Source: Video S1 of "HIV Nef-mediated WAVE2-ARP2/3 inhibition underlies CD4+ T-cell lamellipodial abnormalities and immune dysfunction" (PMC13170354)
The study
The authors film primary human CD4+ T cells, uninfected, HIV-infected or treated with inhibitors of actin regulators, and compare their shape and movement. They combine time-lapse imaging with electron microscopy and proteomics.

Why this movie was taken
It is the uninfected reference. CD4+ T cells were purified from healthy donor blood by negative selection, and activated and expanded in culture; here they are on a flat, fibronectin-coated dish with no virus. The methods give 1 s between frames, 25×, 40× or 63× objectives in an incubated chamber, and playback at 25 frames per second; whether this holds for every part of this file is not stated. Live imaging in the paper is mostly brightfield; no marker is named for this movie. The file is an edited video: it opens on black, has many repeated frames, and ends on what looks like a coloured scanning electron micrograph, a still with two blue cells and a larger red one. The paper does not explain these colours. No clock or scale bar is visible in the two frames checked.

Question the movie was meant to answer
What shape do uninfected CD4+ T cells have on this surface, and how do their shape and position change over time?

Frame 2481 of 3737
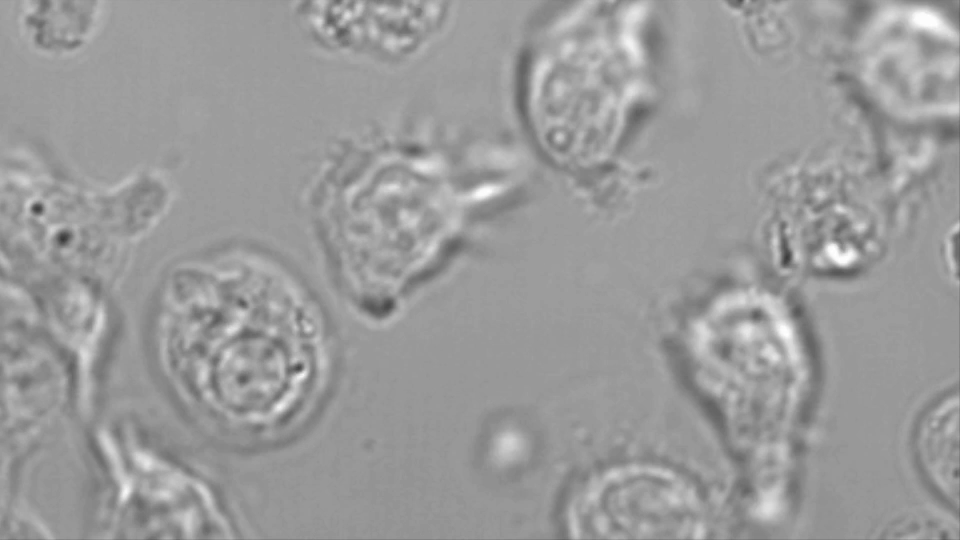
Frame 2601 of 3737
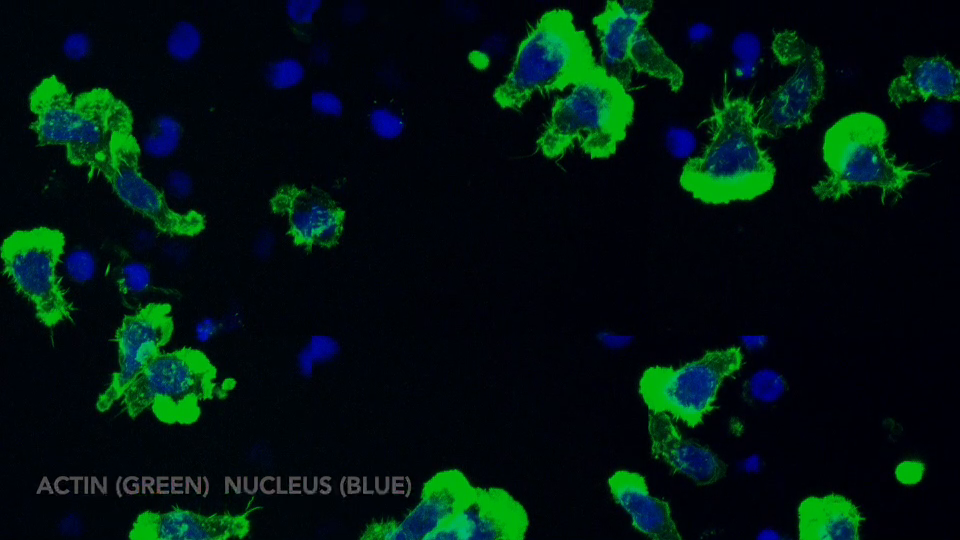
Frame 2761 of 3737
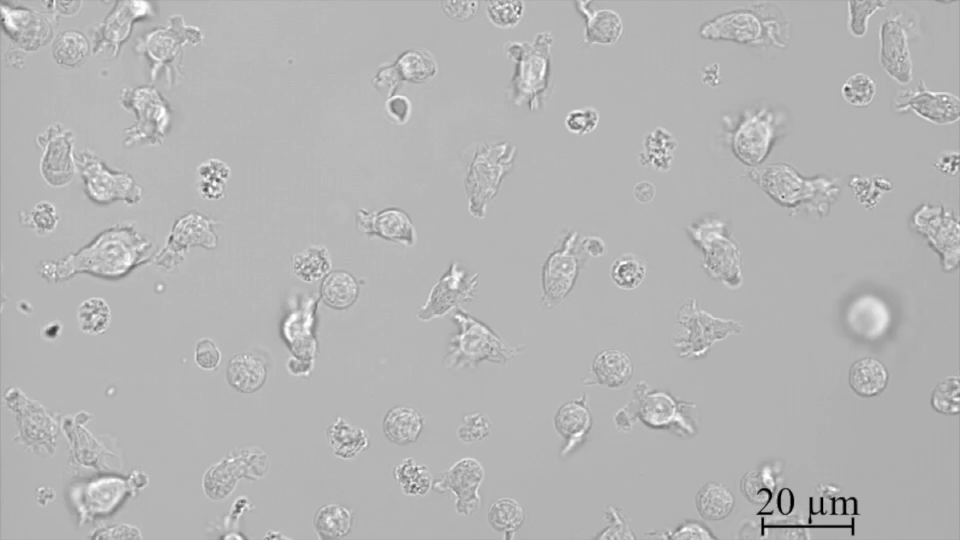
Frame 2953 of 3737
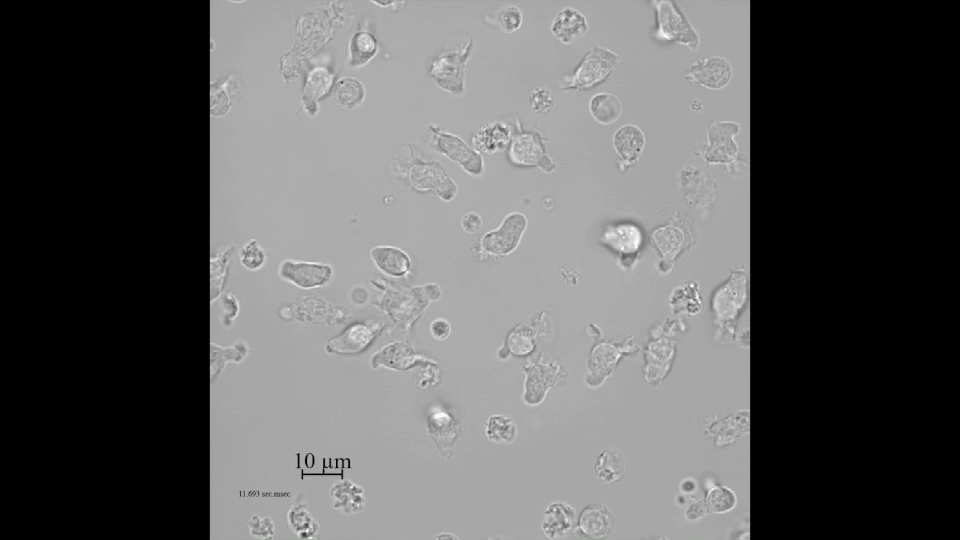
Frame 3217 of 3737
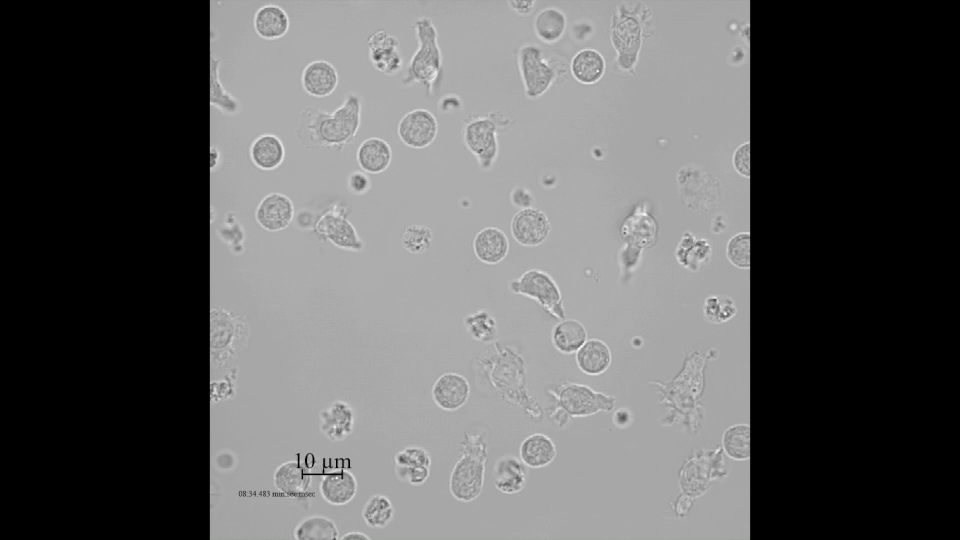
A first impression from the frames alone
Two polarized cells stay joined at narrow or rounded ends while their ruffled fronts point apart. Seen: the link persists while the pair's axis bends and one partner shortens and re-elongates, and a third cell comes and goes. Known: uropods of other T cells concentrate adhesion molecules such as ICAMs. Inference: the link could be a flexible rear-to-rear adhesion that leaves both fronts active, or a midbody left by incomplete division. It is one event shown twice.

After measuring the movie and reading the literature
Two T cells stay paired at their rears
One pair of healthy T cells drifts into view already side by side and stays together at one point for the rest of the clip while their ruffled fronts point apart, which fits the known stickiness of the T-cell rear, although a physical bond is not shown.

A physical bond between these cells is not shown, its molecules cannot be tested in unlabelled bright-field film, and there is only one pair.

Activated T cells crawl with a ruffled front and a trailing uropod, and they clump in culture. The first reader saw two such cells stay joined at their rears while their fronts pointed apart. The pixels partly bear this out. Three cells drift into focus already clustered (frames 2626-2640), so formation was not filmed. The main pass is continuous and the enlargement is a replay.

Cells A and B stay together in 21 of 21 sampled frames. The weakest textured path between them, kept to a corridor that shuts out the third cell, is 6.2-13.2 grey levels against a background of 2-3. The same kind of measure falls to 2.0-2.7 once the third cell has visibly left. But calibration goes against reading this as contact: ordinary cell halos would give the lowest values across a gap of about 1.2 um, and hand-read gaps reach 2.4 um. The pair swivels: the angle between the bodies ranges from 101 to 176 degrees and the line of centres turns by about 50 degrees (hand-placed points), while both cells ruffle on their outer sides.

Three corrections: A's contact begins on its side and is at the rear in only about 18 of 21 frames; A's contacting end is rounded, so only B has a clear uropod-like rear; and surrounding cells and debris drift too, so joint migration or pulling cannot be claimed. The clip has no clock; at the rate of a clocked clip in the file the event lasts a few minutes.

For this pair, ordinary homotypic adhesion near the uropod is the best explanation (about 65%). A review says uropods on 2-D surfaces may capture other leukocytes and mediate homotypic aggregation (PMC2276041), and Gag-expressing primary T cells hold partners by the uropod for over 20 minutes (PMC2965768). A midbody between sister cells (about 20%) is not excluded: no strand is visible, but a 1 um body could be missed. Proximity without a bond (about 12%) is weakened by the pair staying together through turning and shortening.

The source text, legends and all three figures do not mention or show such a pair. No repeat was seen in sampled stills of three other movies (0 of 3) or other clips of this one. What is left as new is one unmarked example of a known behaviour.

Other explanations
1. Sister cells joined by a midbody or bridge, about 20%. For: expanded cultures; similar-sized pair; point-like persistent joint; bright dot at B's tip at 2675 (=2850 in replay). Against: C shares the hub, so another adhesion is needed anyway; A's contact moves from side to rear; no strand seen across the gaps; the dot appears in frames with thick defocused edges (also 2899, 2906), so probably optical. Not excluded: about 1 um is near the resolution limit and no division is filmed.
2. Proximity without a bond, about 12% (raised after calibration). For: the seam signal can be produced by two halos about 1.2 um apart, gaps to 2.4 um are read, and flow may carry both. Against: together through turning and shortening in 21 of 21 frames, while C separates and other contacts in the clip break.
3. Debris or a membrane tether, about 3%. A fine fibre at B's rear (2927-2934) points past A, not across the joint.
Splice or duplicate-frame artefact is excluded for the main pass.

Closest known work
Nearest: PMC2276041 (opened; review, 2000): on endothelium or other 2-D substrata the uropod may capture other leukocytes and mediate homotypic aggregation, citing del Pozo 1996 and 1997 (originals not found or opened). Same: uropod as adhesive pole, 2-D substrate. Differs: not specifically rear-to-rear, no film of diverging fronts.
PMC2965768 (opened): uropod-mediated T-T contacts, one over 20 min while the cells moved; most new contacts at the uropod (74 polarized cells). Differs: Gag-expressing cell with target cell; passages read do not say which pole of the target is touched.
PMC6143661 (not opened; abstract): LFA-1/ICAM-1-dependent T-cell aggregates in tumours; CD8, no polarity.
Searches for migrating sister T cells joined by a midbody gave nothing specific.
Left as new: only one filmed example in which a partner meets the other's rear and the contact shifts from side to rear while both fronts ruffle.

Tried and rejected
First drift track kept only the burned-in scale bar and one moving object; its drift-corrected positions are discarded. Second, hand-seeded track: low match quality (0.3-0.7), uneven drift; no claim of pulling or net migration. Halo calibration went against reading the seam signal as membrane contact, so that claim was dropped. Unrestricted path values were partly bridged by C and were redone in a corridor. The bright dot at B's tip follows focus and is not evidence for a midbody. Contact-type frequencies not computed. Literature searches for an exact rear-to-rear precedent: none found.

